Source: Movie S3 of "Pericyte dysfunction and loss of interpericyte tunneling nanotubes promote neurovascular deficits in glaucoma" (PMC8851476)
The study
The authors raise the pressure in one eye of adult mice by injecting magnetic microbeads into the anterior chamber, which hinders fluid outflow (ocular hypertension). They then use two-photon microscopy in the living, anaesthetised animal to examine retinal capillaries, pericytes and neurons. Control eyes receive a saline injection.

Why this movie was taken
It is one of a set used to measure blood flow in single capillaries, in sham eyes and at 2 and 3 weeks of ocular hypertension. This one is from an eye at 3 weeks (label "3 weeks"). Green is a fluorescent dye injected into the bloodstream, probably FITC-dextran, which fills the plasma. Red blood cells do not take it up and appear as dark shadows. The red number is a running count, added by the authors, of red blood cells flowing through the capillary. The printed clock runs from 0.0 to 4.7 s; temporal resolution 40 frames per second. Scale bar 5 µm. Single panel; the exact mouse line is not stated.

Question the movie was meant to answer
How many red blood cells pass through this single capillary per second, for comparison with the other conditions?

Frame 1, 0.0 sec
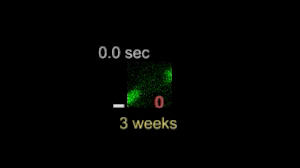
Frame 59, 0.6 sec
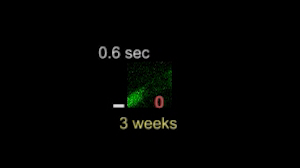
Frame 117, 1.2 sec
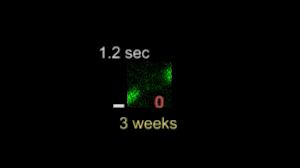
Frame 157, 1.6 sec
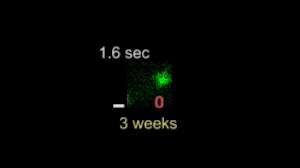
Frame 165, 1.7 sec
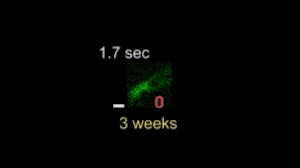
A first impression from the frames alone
Cells repeatedly stop with their front just past the same thin place, yet others pass it fast. The dark gap rests at almost the same position in the halts at 0-1.4, 1.8-2.1, 3.2-3.5 and about 4.5 s, and slower steps at 2.4, 2.6 and 4.2 s occur there too. When plasma fills the lumen (frames 246, 275, 301, 390, 419), this stretch is persistently narrower and dimmer. A weak drive alone would stop cells at random positions. A partial narrowing near the size limit for cell entry would act as a threshold element: a small change in pressure, cell stiffness or cell size would decide between stopping and passing. This could turn a modest constriction into intermittent rather than uniformly slow flow (inference). No pericyte is labelled.

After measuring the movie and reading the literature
Blood cells brake at one narrow capillary spot
In one tiny retinal vessel of a glaucoma-model mouse, 9 of the 11 dark columns of blood cells seen arriving slowed sharply at the same narrow spot, and all four stops, lasting a tenth of a second to over a second, happened there.

What cannot be tested comes first: nothing in this movie labels a pericyte or nucleus, records pressure or breathing, or changes lumen size. The cause of the hindrance and the threshold idea stay inference, and all counts are from one capillary.

Red cells here do not merely flow slowly; they are held at one place. I removed held frames (192 real images at 40 fps), straightened the vessel, corrected sideways motion and followed the edges of each dark column. In 4 of 4 halts the leading edge rests at 6.0-7.3 µm from the downstream end, within about 1 µm of the narrowest, dimmest lumen at 7.2 µm, which is 3.5 µm wide against nearly 5 µm upstream. The edge finder recovers synthetic gaps elsewhere, so the position is not a detection bias.

Of 11 columns whose approach is seen, 9 slow to less than half their previous step at this spot and 2 do not (hand count from a check, criterion set afterwards). Median front speed is 269 µm/s upstream and 44 µm/s at 4-8 µm with halts left out; that second figure misses the fastest crossings. Slow passes at 2.4, 2.6 and 4.2 s brake there too. In all three halts whose start is seen, the column travels in from upstream, so the lumen did not simply collapse. A weak or pulsing drive alone would not choose one place.

The first reader missed a sideways swing of about 2 µm every 1.1-1.4 s, probably breathing. Three of four releases fall within 0.06 s of its peaks; the first is half a second away (p=0.034 for all four). This is a hint only. The swing also explains the apparent backward creep in the first halt.

Against a simple constriction: the dim waist may be partly tilt out of focus; columns are about 13 µm long against 9 µm in Movie S2, so they may be short trains of cells; their constant length leaves open an obstacle acting on the upstream end; axial motion is uncorrected.

No other opened movie shows repeated stopping at one spot (0 of 4). S4 shows one stop beside a labelled pericyte, S8 one stuck cell; S1 and S2 show none in a second each.

The source reports stalls at pericyte constrictions and counts them; Figs 2-3 and the supplement images were not viewed. Stalls near pericytes in brain and reversible retinal stalls are known. This is a well-resolved new case of a known kind.

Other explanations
1. Fluctuating drive alone. For: 3 of 4 releases near displacement peaks. Against: it predicts scattered stop positions (observed SD 0.56 µm, n=4), and slow passes at other phases brake at the same spot. Sole cause 0.1; timer acting with a fixed site about 0.3.
2. Motion or focus artefact. For: about 2 µm periodic motion with dimming; in the first halt front position follows displacement (r=0.73), so that creep is probably tissue motion. Against: arrivals and departures of 4-12 µm per frame. Sole cause 0.03; contributor to the dim waist about 0.5.
3. The columns differ: red-cell trains or leukocytes. For: gaps about 13 µm against 9 µm in S2; dye excluded over about 160-200 fL, above one mouse red cell (about 50 fL, general knowledge). Against: moving and stopped S3 gaps are similar in length. Short trains about 0.5; leukocyte in every halt under 0.1.
4. Lumen collapse instead of cells. Against: in 3 of 3 halts whose start is seen, the dark column travels in from upstream. 0.03.
5. Endothelial nucleus, bend or nearby branch at the site. Cannot be separated from a pericyte; about 0.35.

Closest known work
Nearest opened: PMC8851476 (source, passages): stalls at pericyte constrictions in the same model; and PMC11537984 (Korte 2024, passages): transient and prolonged blocks near pericyte somata in brain, where constriction is largest. Same: stops tied to a local constriction. Left as new: repeated sub-second braking and stopping of successive columns at one spot in one retinal capillary, by position at 40 fps, plus a weak hint of motion-locked release.
PMC8842443 (passages): in mouse retina a single stuck cell halts a branch; stalls about 1.5% of segments, seconds to minutes, 2 of 9 and 2 of 7 repeating in the same capillary. Same reversible, sometimes repeated stalls; no within-capillary position in passages read.
PMC6516827 (passages): respiration moves the imaged mouse retina; supports breathing as the motion's source.
PMC10495839, PMC13334891, PMC4641192: search openings only, not opened.

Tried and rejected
Held frames as the cause of halts: rejected. First edge finder gave false fronts near 5 µm in plasma-filled frames because the lumen is dim there; replaced by a profile-normalised one tested on synthetic gaps. True backward flow in the first halt: not supported, creep follows tissue displacement. Lumen collapse: rejected. Column size alone deciding stopping: not supported. "Every column brakes": withdrawn, 9 of 11. First S4 kymograph missed the capillary, redone. S1 gap lengths: not attempted, too fast and noisy.

